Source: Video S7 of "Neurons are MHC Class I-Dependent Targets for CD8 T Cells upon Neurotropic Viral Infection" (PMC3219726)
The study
The authors grow cortical neurons from Lewis rat embryos (day 18), infect them with Borna disease virus (BDV), a virus that does not itself kill the cells it infects, and culture them for 14 days. They add CD8 T cells sorted from the brains of BDV-infected Lewis rats, without further stimulation in culture, and study how the two cell types interact.

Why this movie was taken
It is the infected condition of a pair; a companion movie shows the same kind of T cells on non-infected neurons. Neurons are loaded with calcein-AM (green, a dye retained inside live cells) and T cells are labelled with the membrane dye PKH-26 (red). Single panel, live confocal imaging at 37°C, about one frame every 18-20 s, for about 45 min by the printed clock. Scale bar 20 µm; the thin grid is an overlay.

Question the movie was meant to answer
After brain-derived CD8 T cells are added, does the shape or calcein staining of infected neurons change or stay the same, and if it changes, when and where relative to the T cells?

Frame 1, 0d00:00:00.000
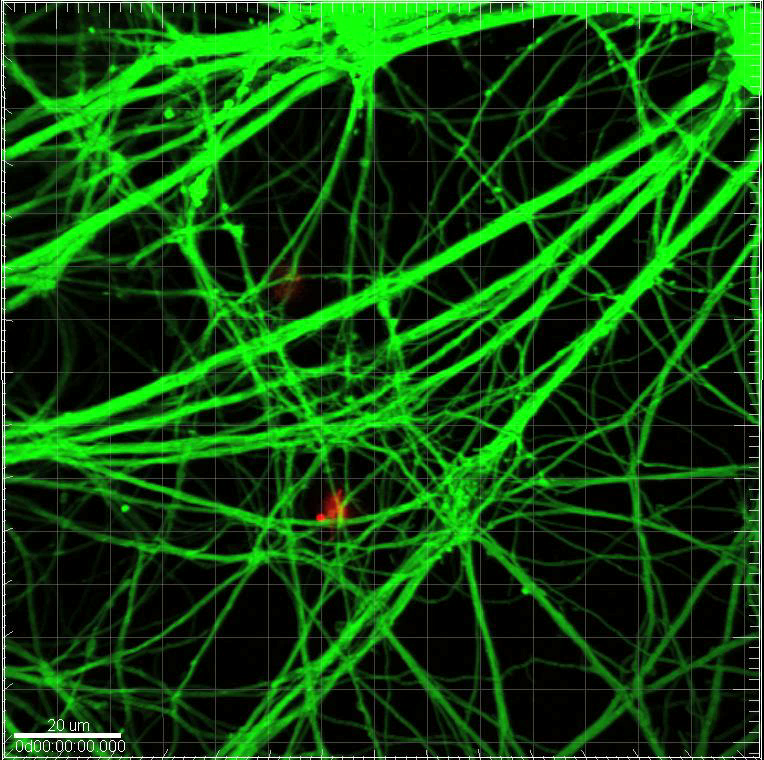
The infected cortical neurons start this recording alive and connected, so any loss of calcein or change of shape can be judged against an intact network. Live cells cleave calcein-AM with esterases and hold the product behind an intact plasma membrane; here it fills thick neurite bundles, the fine branches between them and the brightly stained regions, probably clustered somata, where bundles converge. Most neurites are smooth and continuous, although a few swellings along thin processes, mainly near the upper clusters, are already present and cannot be blamed on later events.

BDV persists in neurons without lysing them, and nothing here marks infection itself. In other work, CD8 T cells recognise viral peptide on MHC class I, which neurons usually display sparingly, and can respond with perforin and granzymes, Fas ligand or interferon-γ. Perforin damage severe enough to breach the membrane should release calcein, whereas apoptosis could bleb or fragment neurites before dye is lost; a cytokine effect would probably be slower.

Two PKH-26-labelled T cells are visible. One lies among thin neurites below the central bundles, overlapping them closely enough to suggest contact; the other is fainter, probably at a different depth. Neurites beside both keep their calcein, so no local injury is evident yet.

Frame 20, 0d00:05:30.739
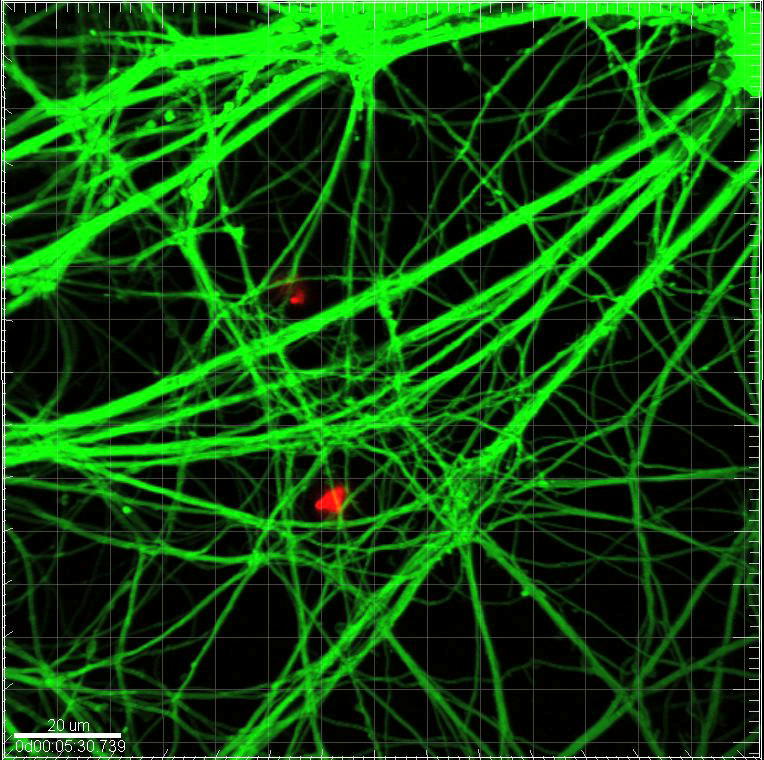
The lower T cell holds its place and draws in small outlying processes, while the infected neurons show no clear injury during these first five and a half minutes. At the start its faint, irregular body has a separate PKH-26-positive spot beside the curved neurite and a thin extension along a nearby one. A second small spot shows on its hub-facing side, a few micrometres from the body, until about 4:30. By 5:30 these have merged or faded, leaving a compact wedge. They are probably tips of fine protrusions, though the body also moves into focus. The upper T cell stays put and gains a persistent bright spot beside its faint body.

Receptor engagement can stop a scanning T cell, but CD8 T cells also pause for about 20 minutes on neurites in uninfected cortical cultures (PMC9960285). Arrest here therefore need not mean viral peptide.

Neurites touching or passing beside both cells remain continuous and calcein-filled, which argues against rapid membrane rupture there so far. One round calcein-filled body shows near the upper clusters by about 4 minutes, where none was visible at first, and stays. It could be a new swelling or one entering the focal plane.

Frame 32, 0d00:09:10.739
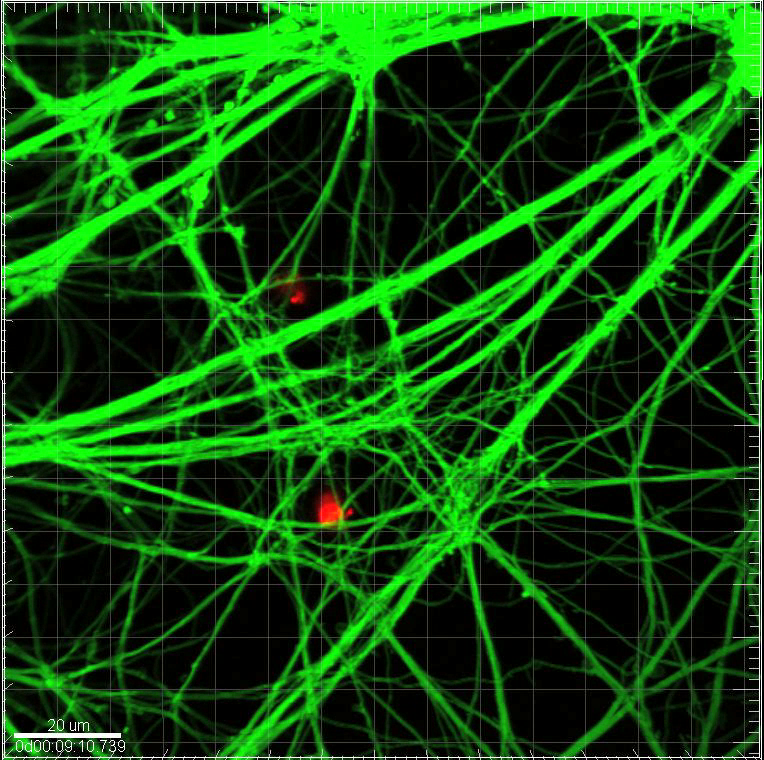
The lower T cell keeps probing the same small patch of neurites, and the infected neurons still show no injury. Its wedge-shaped body rounds up and settles about 2 µm onto a thin, curved neurite. From about 7:20 a small PKH-26-positive spot is again present on its side facing the nearby neurite hub, close to where one had faded a few minutes before, and it is still there at 9:10. Its return to the same side of the cell favours the tip of a thin protrusion whose stalk is faint or out of focus, though a shed membrane fragment would look similar.

Such reshaping without travel fits a live T cell driving actin-based protrusions while anchored. In other systems, T cells held by antigen often round up against their target, but PKH-26 shows neither a synapse nor granule release, so recognition remains a guess. The upper T cell hardly changes.

The neurites crossing the lower cell stay continuous and calcein-filled, as does the hub, so several minutes of close apposition have caused neither detectable dye loss nor new beading there.

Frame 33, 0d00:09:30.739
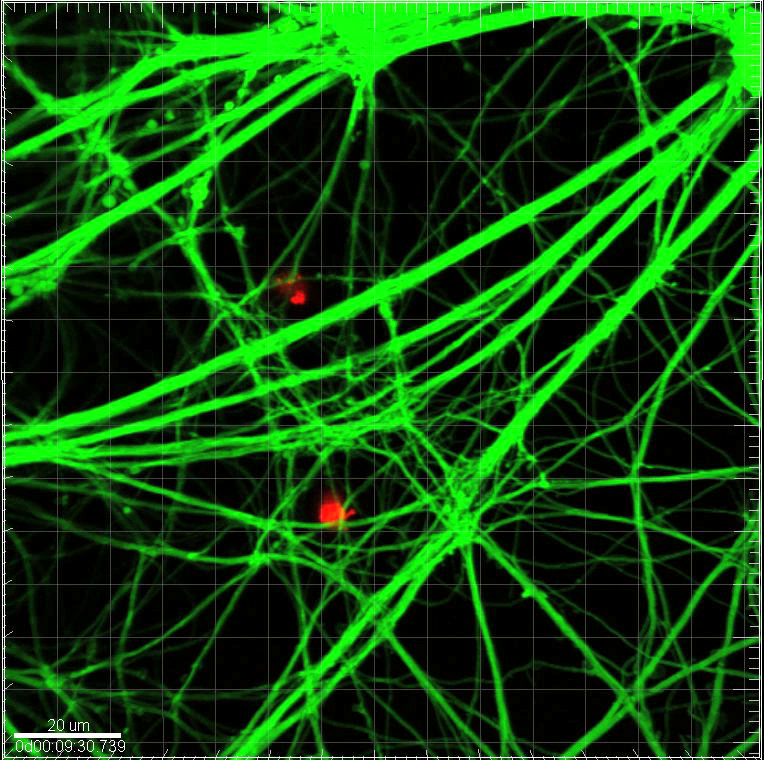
The lower T cell is still holding its place and probing, and the spot on its hub-facing side now looks like part of the cell. A short PKH-26-positive stalk joins it to the rounded body, which favours the earlier reading of a thin protrusion over a shed membrane fragment. The plane of focus also shifted slightly, so the stalk may have come into view rather than grown in these 20 s. The same shift probably explains why the upper T cell's bright spot looks crisper and its faint body more grainy.

The protrusion is only a few micrometres long and stops well short of the hub, so any contact it makes is with fine local neurites. A T cell could sample surface MHC this way, but the dye cannot show whether it has found viral peptide.

The infected neurons are unchanged: the hub, its radiating neurites and those under the T cell stay continuous and calcein-filled, with no new beading.

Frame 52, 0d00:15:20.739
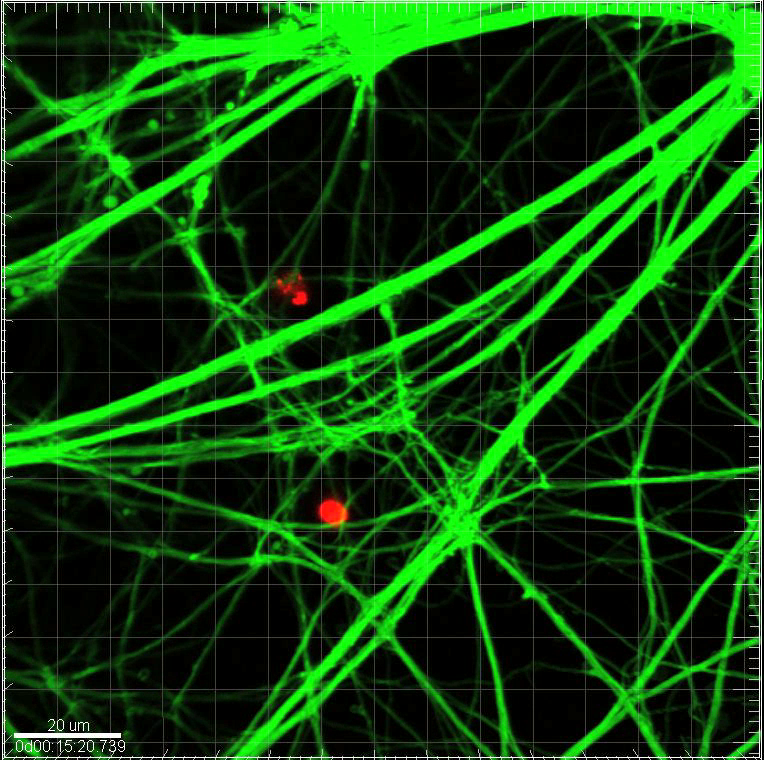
The lower T cell pulls in its protrusion and becomes nearly spherical without leaving its patch of neurites, while the infected neurons keep their overall architecture. It changes outline while the hub-facing process is still present, then has a smooth, compact profile by 15:20. Lost traction or a pause in actin-driven probing could explain this, as could rounding against a target. Its staying in place therefore supports prolonged apposition, but not antigen recognition or killing.

The upper T cell also stays put, and its faint body resolves into several PKH-26-positive spots beside the persistent bright one. These may be internalised or clustered membrane, or a cell in poor condition; a change in focal plane could also expose them.

Many fine neurites look dimmer, including ones far from either T cell, so focus drift or bleaching is likelier than local calcein leakage. The curved neurite at the lower T cell remains continuous. One swelling near the upper clusters looks rounder, but it is distant from both T cells and was already there, so it is weak evidence of injury.

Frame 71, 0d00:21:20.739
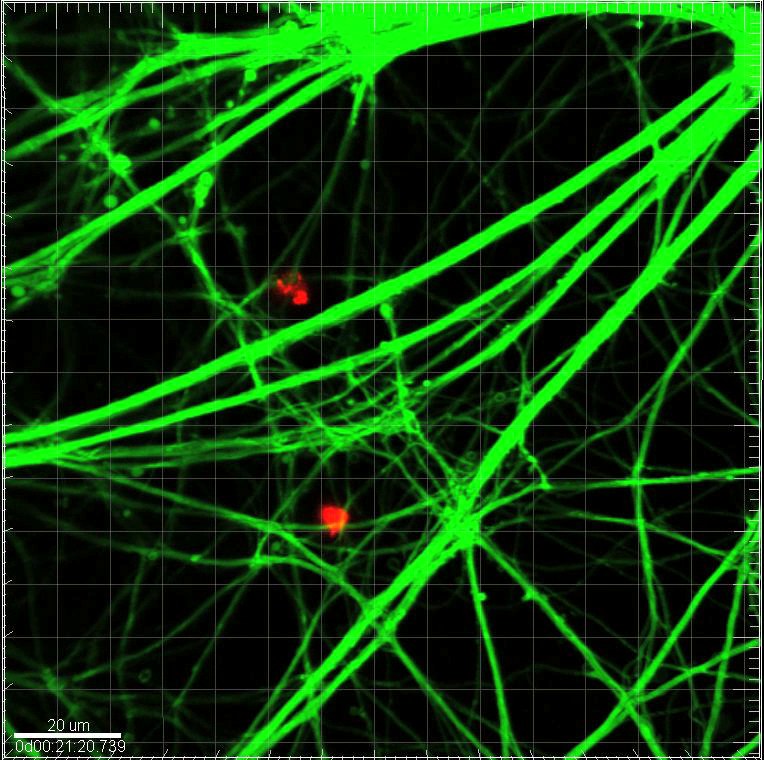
The infected neurons begin to form new focal swellings while keeping their calcein, the first change here that is hard to put down to focus alone. A bead emerges on the previously smooth neurite descending from the hub between about 18:10 and 19:30 and persists, growing as it rounds up, and by 21:20 others stand out on strands near the central mesh. The clearest lie roughly 30 µm from either T cell's body, whereas the neurite under the lower T cell stays continuous.

Retained dye argues against gross membrane rupture. Beading could reflect local cytoskeletal breakdown, calcium or osmotic stress, or stalled transport. Injury spreading along neurites from an unseen contact is possible, but so are phototoxicity and spontaneous swelling, and this movie alone cannot separate these.

The lower T cell stays round until 17:50, is angular by 18:10, and then extends a short tip across the curved neurite. Its rounding was therefore reversible, more like a pause in probing than its death. The upper T cell hardly changes.

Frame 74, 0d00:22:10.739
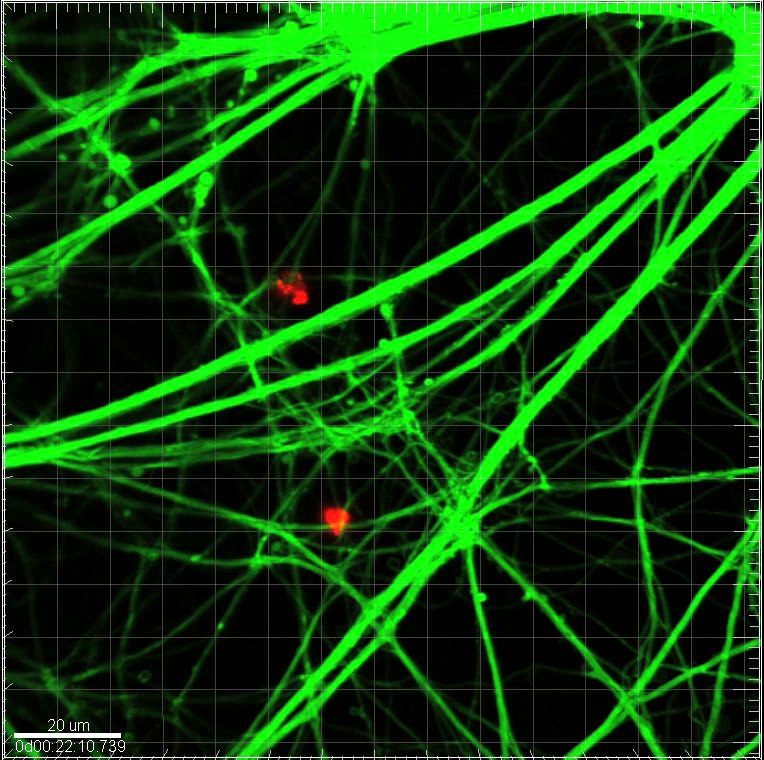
The infected neurons barely advance in these 50 s, with no burst and no spread of beading across the network. The bead on the neurite descending from the hub does not pinch off, and the strands on either side of it keep their calcein. It enlarges only marginally, continuing the slow growth of the past minutes, so this is gradual local swelling rather than rapid fragmentation, and not yet a settled state. One small calcein-bright spot does become visible by 21:40 on a thin neurite about 30 µm from the lower T cell and stays. It could be a new varicosity, or cargo or a process entering the focal plane, so it adds little to the case for injury.

The lower T cell keeps its footing and tapers to a point across the curved neurite, its tip shifting by about a micrometre. That fits continued actin-driven probing by an anchored cell. The neurite beneath remains continuous, so contact still brings no visible local damage. The upper T cell's PKH-26-positive spots barely rearrange.

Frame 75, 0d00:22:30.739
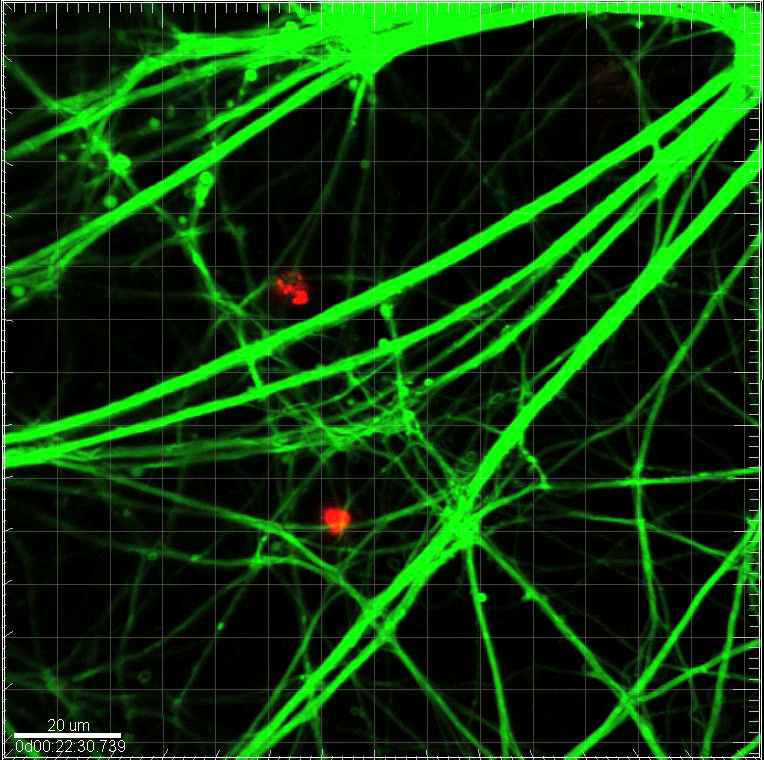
The infected neurons are essentially unchanged over these 20 s. The bead on the neurite descending from the hub keeps its shape and its calcein, and the older swellings near the upper clusters neither burst nor spread. Fine neurites dim together by nearly a tenth, near and far from the T cells; this is a step in focus, not calcein leakage.

The lower T cell's pointed tip becomes blunter while its body stays on the curved neurite, which remains continuous beneath it. A small retraction would fit the earlier cycle of extension and withdrawal by an anchored cell, but the same focus step could hide the tip. The upper T cell stays put, its PKH-26-positive spots only slightly rearranged.

A very faint, diffuse PKH-26 haze lies in the gap beneath the uppermost bundle, far from both T cells. It may be a third T cell above or below the focal plane, moving in or merely brought nearer to focus, but it is too dim to identify. The neurites beside it look unaltered.

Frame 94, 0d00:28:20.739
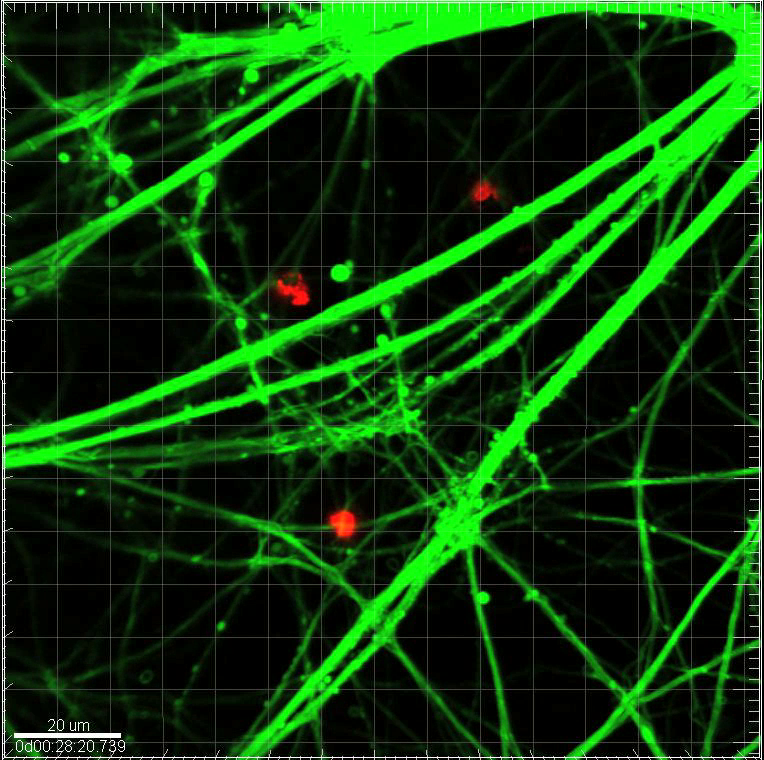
The infected neurons now bead across much of the network while still holding calcein, so their processes are probably swelling locally rather than bursting. From about 25:40 the smooth edges of the central bundles turn knobbly, and small varicosities multiply in the mesh and on distant neurites. About 9 µm from the upper T cell, a calcein-filled sphere appears by 26:10 and grows to roughly 4 µm. Water or calcium entry with cytoskeletal breakdown could produce this; perforin is one possible trigger, but it is not visible here.

The earlier faint haze was probably a third T cell: PKH-26 signal appears at successive positions, sharpening beside the upper central bundle at 25:40, where it stays. If this is one cell, it covered about 30 µm in three minutes, then arrested. Beading intensifies around its arrival, but earlier swellings and the broad distribution argue against this cell alone being the cause; phototoxicity remains possible.

The lower T cell rounds up in place, and the curved neurite beneath it shows no break. A small bead does brighten from about 26:30 on a fine neurite some 2-3 µm from its edge, so local injury near it begins within the same minutes as the wider beading, not before it.

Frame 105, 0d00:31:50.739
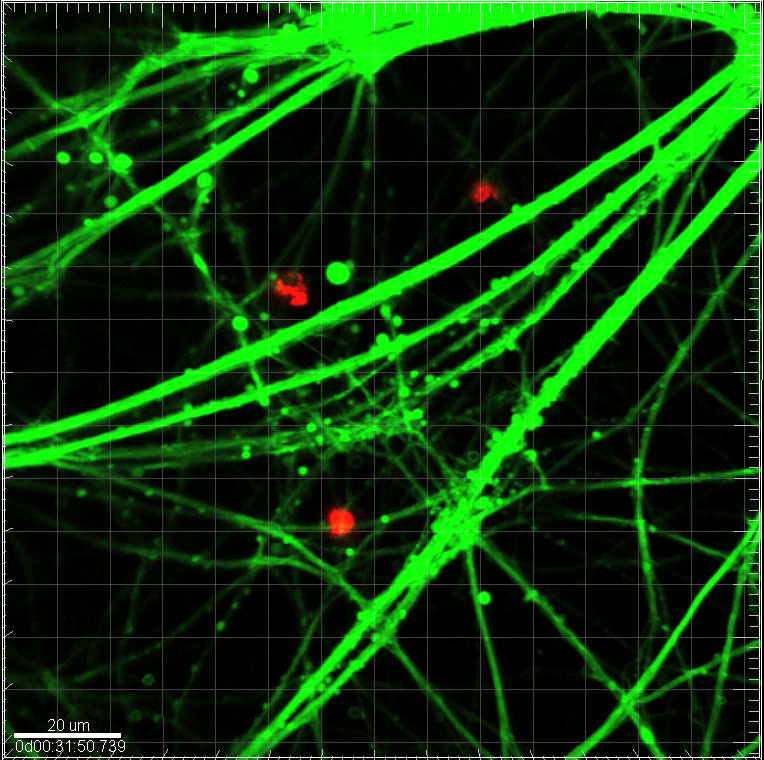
The infected neurons continue to swell at discrete points, and some fine processes in the central mesh now resemble rows of separate spheres. Existing beads round up and new ones join them progressively, clearest from about 30:00, so the injury is advancing rather than recovering. Fluid is probably collecting where the cytoskeleton has weakened, drawing calcein-filled cytoplasm into the swellings; whether the thin links between them have broken cannot be resolved. The sphere beside the upper T cell grows to about 4.7 µm and stays bright, which argues against an open membrane there. The thickest bundles are saturated, so modest dye loss in them would be hidden.

Beading around the lower T cell becomes clearer too: the small bead already close to it brightens, and a varicosity emerges about 5 µm from its edge, toward the hub, by 30:30. All three T cells stay put, the lower one rounded. New beads also form far from them, and several neurites beyond the hub remain mostly smooth, so damage is uneven but does not simply track visible contact.

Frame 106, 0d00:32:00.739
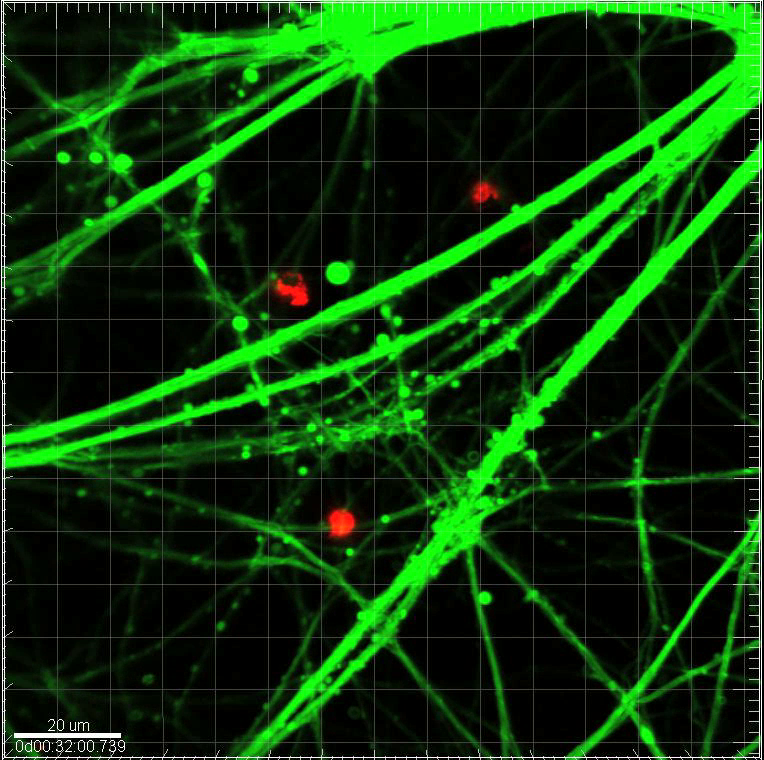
The infected neurons hold their beaded state over these 10 s: no swelling bursts, detaches or visibly gains a neighbour, and the sphere beside the upper T cell keeps its size and calcein. Injury that has built up over minutes would hardly advance in so short a step, so this neither shows that it has stopped nor suggests recovery. Fine processes do dim together by about 7%, near and far from the T cells, while the discrete beads keep their size and brightness. That pattern fits a step in focus better than a sudden, network-wide membrane failure, which should have emptied beads as well.

A few round profiles, including one beside the bundle just above the hub, have a thin calcein rim and a dark centre in both frames. They may be fluid-filled vacuoles or blebs with little dye inside, though defocused beads can look similar.

All three T cells remain in place. The lower one stays compact, with edge changes no larger than frame-to-frame variation, and the neurite passing beneath it shows no new break.

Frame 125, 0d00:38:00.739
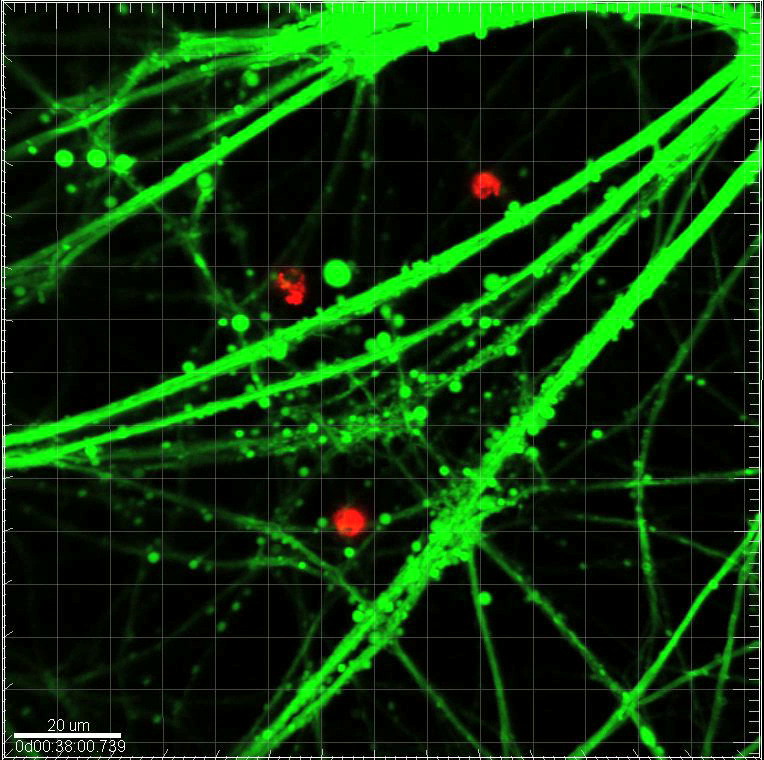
The infected neurons keep gathering their calcein into swellings, as expected if weakened neurites draw cytoplasm into beads without rupturing. Beads multiply steadily along the central bundles, around the hub and on the fine lower neurites, where the shafts between beads look dimmer. That favours redistribution, although focus, bleaching or some leakage could also dim thin shafts, and continuity between beads is unresolved. The sphere beside the upper T cell grows to about 5 µm and stays bright, so its membrane still holds dye.

The lower T cell now has beads on several sides: by about 34:00 another appears within about 2 µm of its edge, on the side away from the hub, while the earlier ones persist and enlarge. The cell stays round, shifts about 1.5 µm toward the hub and widens, through spreading, swelling or a focus change. The T cell near the upper bundle shows a larger, ring-like profile by 38:00 and shifts by about 2 µm.

Because swelling also advances far from all three cells, and several neurites beyond the hub remain continuous, proximity to a visible T cell alone still does not explain the pattern.

